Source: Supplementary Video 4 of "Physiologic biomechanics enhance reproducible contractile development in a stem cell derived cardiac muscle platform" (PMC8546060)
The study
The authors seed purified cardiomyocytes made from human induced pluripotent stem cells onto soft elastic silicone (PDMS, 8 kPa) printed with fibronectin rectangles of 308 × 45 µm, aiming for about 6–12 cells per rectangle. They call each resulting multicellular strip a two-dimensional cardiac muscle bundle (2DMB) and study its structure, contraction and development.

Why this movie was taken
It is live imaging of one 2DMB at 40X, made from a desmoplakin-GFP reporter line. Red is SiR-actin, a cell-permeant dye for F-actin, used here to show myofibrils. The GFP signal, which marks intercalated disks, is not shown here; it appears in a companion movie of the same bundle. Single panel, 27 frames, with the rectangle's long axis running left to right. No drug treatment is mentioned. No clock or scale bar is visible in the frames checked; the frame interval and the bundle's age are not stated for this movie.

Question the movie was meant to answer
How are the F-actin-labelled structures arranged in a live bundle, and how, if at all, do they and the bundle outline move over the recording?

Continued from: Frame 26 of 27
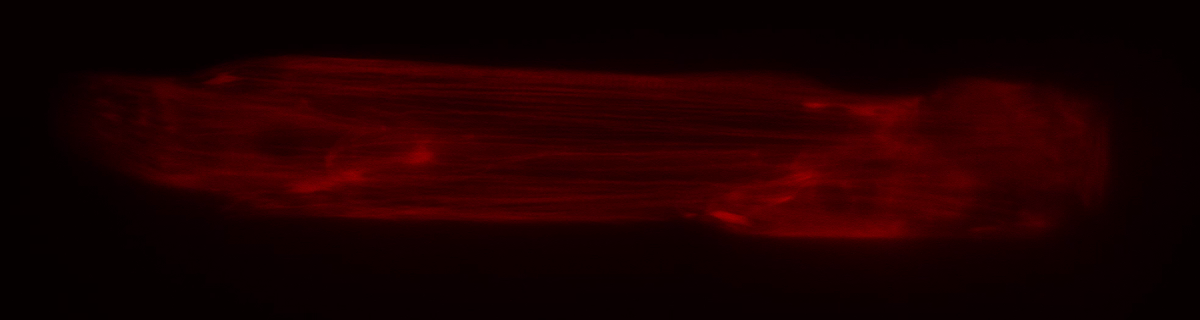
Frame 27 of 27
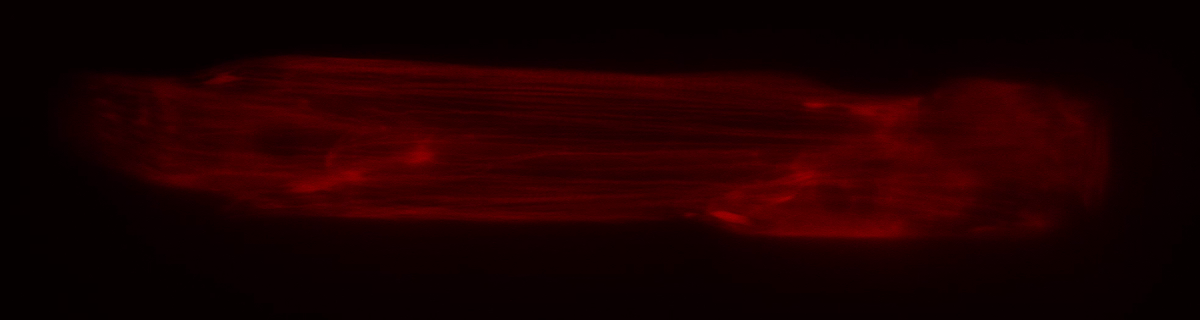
The bundle stays at rest as the recording ends. The junction-like streaks near the faint end, the actin along the nearby long edge and both ends keep their places, with only noise-sized differences. Passive tension in titin and the adhesions probably still balances the silicone. The earlier pause lasted roughly seven frames and this one about five so far, so the missing third beat does not suggest failed excitation.

Over the movie, the myofibrils stay parallel through one partial and one complete beat. Shortening takes about three to four frames and recoil about four to five, and the strip shortens by about 4 percent. Both ends converge, but the strip does not relax in step: the nucleus end lengthens first, the middle swings toward the faint end and slightly past rest, then returns as the faint-side cells let go. Actin landmarks regain their resting positions, so the deformation is axial and largely elastic. Calcium and force remain unmeasured. In the companion movie of this bundle, desmoplakin is concentrated along the oblique actin marks and along a line between the parallel fibrils, which supports reading the marks as intercalated disks and suggests that cells lie side by side in the middle.

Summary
The cardiomyocytes in this bundle work as one contractile strip. Myofibrils run nearly parallel through its middle, so sarcomeres shortening in series pull both ends inward. The recording opens with the bundle already about three quarters shortened, and it peaks near frame 2. It re-lengthens through about frames 3–7 and rests until frame 14. A second beat starts at frame 15, shortens strongly in frames 16–17, peaks at 18, recoils from 19 to about 23, and is followed by rest until frame 27. The peaks are about 16 frames apart; real time is unknown because no frame interval is given.

The strip does not relax in step. The end with the probable nucleus lengthens first, while cells toward the faint end keep shortening for another one to two frames. The middle is drawn toward the faint end, slightly past rest, then returns. In cardiac muscle generally, calcium lets myosin pull on actin, and myosin heads detach as calcium leaves troponin (PMC8553709). Here strained silicone and titin probably supply the recoil, since actin landmarks return to their resting positions. Calcium, force and substrate strain were not imaged.

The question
The movie largely answers it at bundle scale. Long, nearly parallel myofibrils run along the axis mid-bundle, with oblique, brighter actin patches toward both ends and fainter actin in one terminal cell. In the companion movie of this bundle, desmoplakin is concentrated along those oblique patches, and a row of puncta runs lengthwise between the parallel fibrils. The patches are therefore probably intercalated disks, and the middle probably holds cells lying side by side.

Outline and actin move together in two beats, the first only partly recorded. The bundle shortens by about 4.4 percent, close to the 5.0 ± 1.1 percent reported for such bundles (PMC12784218), and widens by only about 1–3 percent mid-bundle. Each tip moves by about 2 percent of bundle length, and the middle swings by up to about half a percent either way. Sarcomere shortening and beat rate cannot be determined from these frames.

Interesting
The late-relaxing faint side stretches the early-relaxing nucleus end. Around frames 5 and 20 the oblique, desmoplakin-bordered structure beside the nucleus is a few percent longer than at rest. The motion recurs in both beats and in the companion movie, whereas a brightfield bundle from the same study recoils about symmetrically. I am confident of the pattern and unsure of its cause: longer calcium transients or slower myosin detachment in the faint-side cells, delayed excitation, or uneven anchorage. A calcium indicator with labelled Z-discs and traction imaging could separate these. Sarcomeres in single iPSC-derived cardiomyocytes can also compete in a tug-of-war, most strongly on stiff substrates (PMC13574337).

The terminal cell at the faint end deforms unevenly. Actin beside its straighter long edge nearly keeps up with the tip, while actin beside the indented edge moves less, in shortening and late recoil. I am fairly confident of this; local junctions, anchorage or sparse fibrils could cause it, and traction force microscopy with labelled adhesions could test it.

Central fibrils lose contrast when the strip is shortest, although they then move slowly, whereas softening at the ends follows speed and is probably motion blur. The mid-bundle loss may mean cells thicken out of focus. Confidence is low; fast volumetric imaging with a membrane dye would show it.

